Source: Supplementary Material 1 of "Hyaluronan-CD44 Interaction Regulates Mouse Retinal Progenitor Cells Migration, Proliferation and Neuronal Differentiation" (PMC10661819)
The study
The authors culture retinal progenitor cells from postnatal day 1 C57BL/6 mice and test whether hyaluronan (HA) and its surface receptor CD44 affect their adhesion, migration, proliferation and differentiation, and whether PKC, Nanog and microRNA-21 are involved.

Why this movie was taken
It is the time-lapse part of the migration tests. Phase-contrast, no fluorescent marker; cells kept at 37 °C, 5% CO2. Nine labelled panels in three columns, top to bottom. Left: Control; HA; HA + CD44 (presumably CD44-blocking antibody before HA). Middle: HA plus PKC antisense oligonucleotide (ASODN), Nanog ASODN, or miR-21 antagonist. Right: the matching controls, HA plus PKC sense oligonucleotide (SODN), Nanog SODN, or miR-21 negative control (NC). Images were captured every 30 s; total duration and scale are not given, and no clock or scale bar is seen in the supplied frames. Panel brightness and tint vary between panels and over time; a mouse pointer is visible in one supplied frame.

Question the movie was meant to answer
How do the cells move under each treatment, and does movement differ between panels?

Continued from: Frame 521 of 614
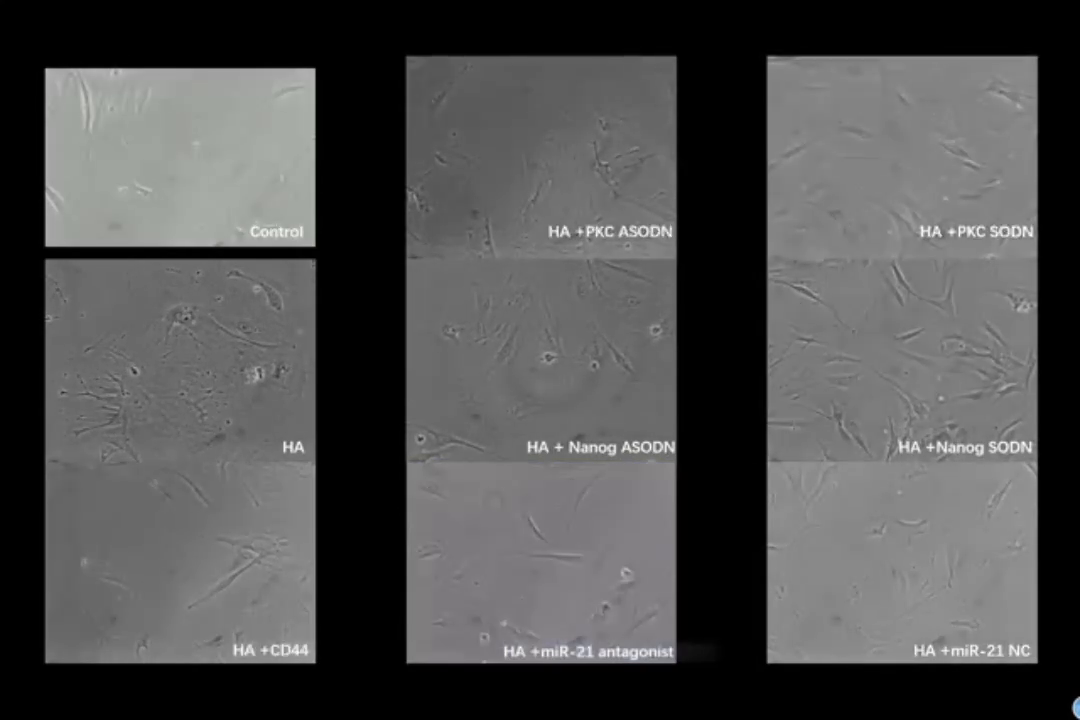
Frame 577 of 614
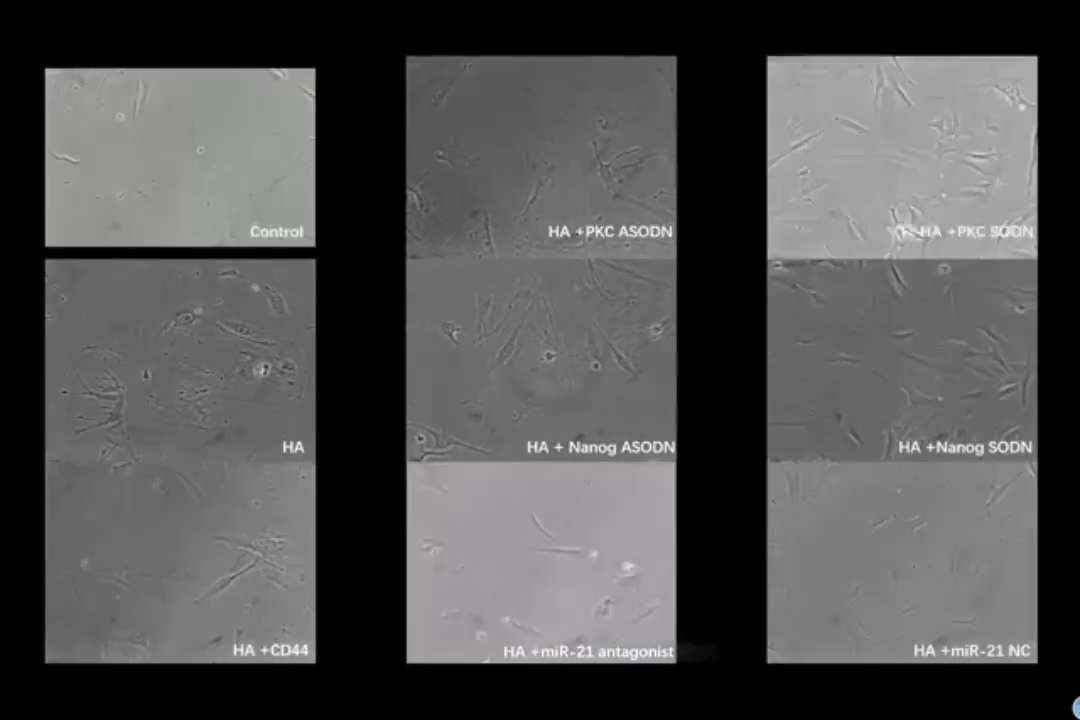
Under Nanog SODN, two linked progenitors lose their contact. The curved bridge near the top thins and breaks, while both spindles stay attached and a compact bright cell comes into view at the field edge beyond the right-hand one. Probably adhesions along the thin process release and actomyosin draws its ends in. A round cell at the upper-left corner turns irregular, as on the previous passes, so this is the same event replayed. It is separate from the later mitotic-looking rounding, and no daughters follow here.

With HA, the compact, dark-centred cell again crawls away from the branched group, the one clear case of a single cell travelling. PKC SODN spindles regain contrast, and a bright, crowded body gathers stepwise at the lower edge, suggesting real rounding or contact, again as before. With miR-21 NC, neighbours near the top join into a chain and one then withdraws a downward fork while contrast is still good, so this retraction is real.

Control cells return at once to their opening arrangement, a restart. The miR-21 antagonist pair meets again almost in place, and the bright body settles at the spindle tip again. PKC ASODN and HA + CD44 cells barely move, and Nanog ASODN cells only extend processes, but one field each leaves treatment differences unproven.

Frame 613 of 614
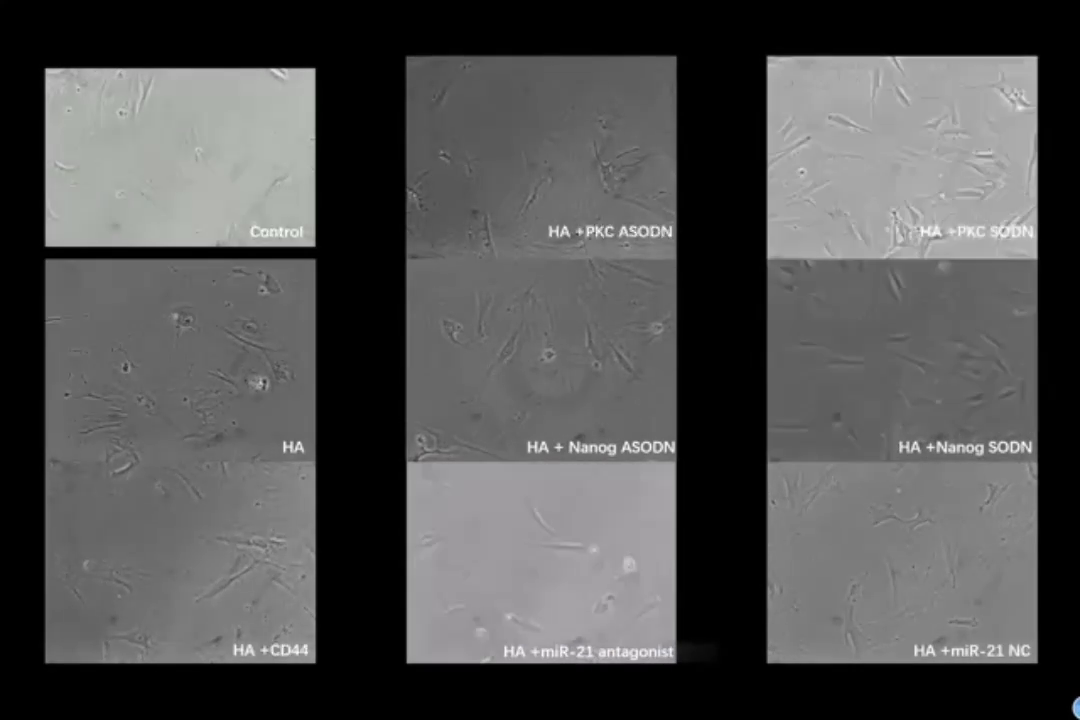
The HA progenitors did not change shape together. In one step, the broad flattened cell near the top right becomes compact, the lower-left branched group becomes separate spindles, and the cell that had crawled away is back where it began, while the bright cell on the right and the one at upper centre nearly hold their places. This is the opening arrangement again, so the record has restarted. The rearrangement it undoes was real and built up gradually through adhesion and actomyosin remodelling. Afterwards the thin downward process of the upper-centre cell becomes fainter, by retraction or fading.

With miR-21 NC, the two small cells near the top stay joined as a curved chain while the left one sprouts short upward processes, as seen before. Nanog SODN cells fade together late, and control spindles gain contrast as their field brightens. With HA + CD44, the row above the diagonal cell starts to pack together. PKC ASODN, Nanog ASODN and miR-21 antagonist cells largely hold position.

As the movie nears its end, this contrast fits a role for the pathway in remodelling, but repeats and unknown timing leave migration speed unmeasurable.

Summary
Postnatal retinal progenitors crawl by extending actin-driven processes, gripping the substrate and contracting to free the rear. The pathway under test would have HA act on this cycle through CD44, PKC, Nanog and miR-21.

Every treatment leaves some cells attached and elongated (frame 25). Each panel is a separate clip that loops a little over two or three times: after a shared skip near frame 31, it returns abruptly to its opening arrangement at its own frame, between frame 187 (HA) and frame 281 (control) on the first pass. Only one pass per panel is independent evidence.

Within a pass with Nanog SODN, a compact cell spreads, a bridge between two cells breaks (frames 35-105), and two spindles round up (frame 191); the one left of centre becomes two-lobed (frame 223), probably in mitosis. The clip ends there (frames 225, 465), so no daughters are seen to re-spread. HA cells lengthen and branch, and one compact cell crawls about 8% of the field width. miR-21 NC neighbours join and part. HA + CD44 cells draw into a tight chain beside a stationary cell. PKC ASODN and Nanog ASODN cells remodel slowly on the spot, and the miR-21 antagonist pair stays nearly in place.

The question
Partly. The cells move mainly by extending, retracting and re-orienting processes; the HA cell is the clearest single traveller (frames 105-173). Within one pass of each clip, the HA, PKC SODN, Nanog SODN and miR-21 NC fields change most: the early and late cell patterns correlate at only about 0.2-0.4, against about 0.5-0.7 for HA + CD44, Nanog ASODN, PKC ASODN and miR-21 antagonist. Each inhibited field therefore keeps more of its pattern than its partner, which fits a role for CD44, PKC, Nanog and miR-21. Inhibition slows remodelling rather than abolishing it. Control cells also rearrange without added HA, so HA's own benefit is not shown. Each treatment has one field, real durations are unknown, and density and contrast differ, so speeds cannot be compared.

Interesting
Probable mitotic rounding occurs where cells are most active. With Nanog SODN, two spindles round and one becomes two-lobed (frames 191-223); with PKC SODN, another shortens to a bright body. Division could therefore inflate a motility score. I am fairly confident of mosts of these as mitotic entry, but not of a proliferation difference. Test with a live DNA dye and an uninterrupted recording, tracking dividing cells separately.

Rounding appears reversible. With Nanog SODN, a compact cell at lower left lengthens in place (frames 25-35, 225-287), so rounded cells need not be dying. The Nanog ASODN rounded cell also loses its halo and draws out, but more slowly. I am fairly confident that the first re-spreads, but not why. Test with a viability dye and labelled paxillin.

The miR-21 antagonist pair barely travels from one end of its clip to the other (frames 35-247), although a bright body settles on one tip. Adhesions that turn over slowly could explain this, but it is one pair and elapsed time is unknown, so confidence is low. Test by tracking many cells on a common clock and measuring paxillin turnover by FRAP, with and without miR-21 rescue.

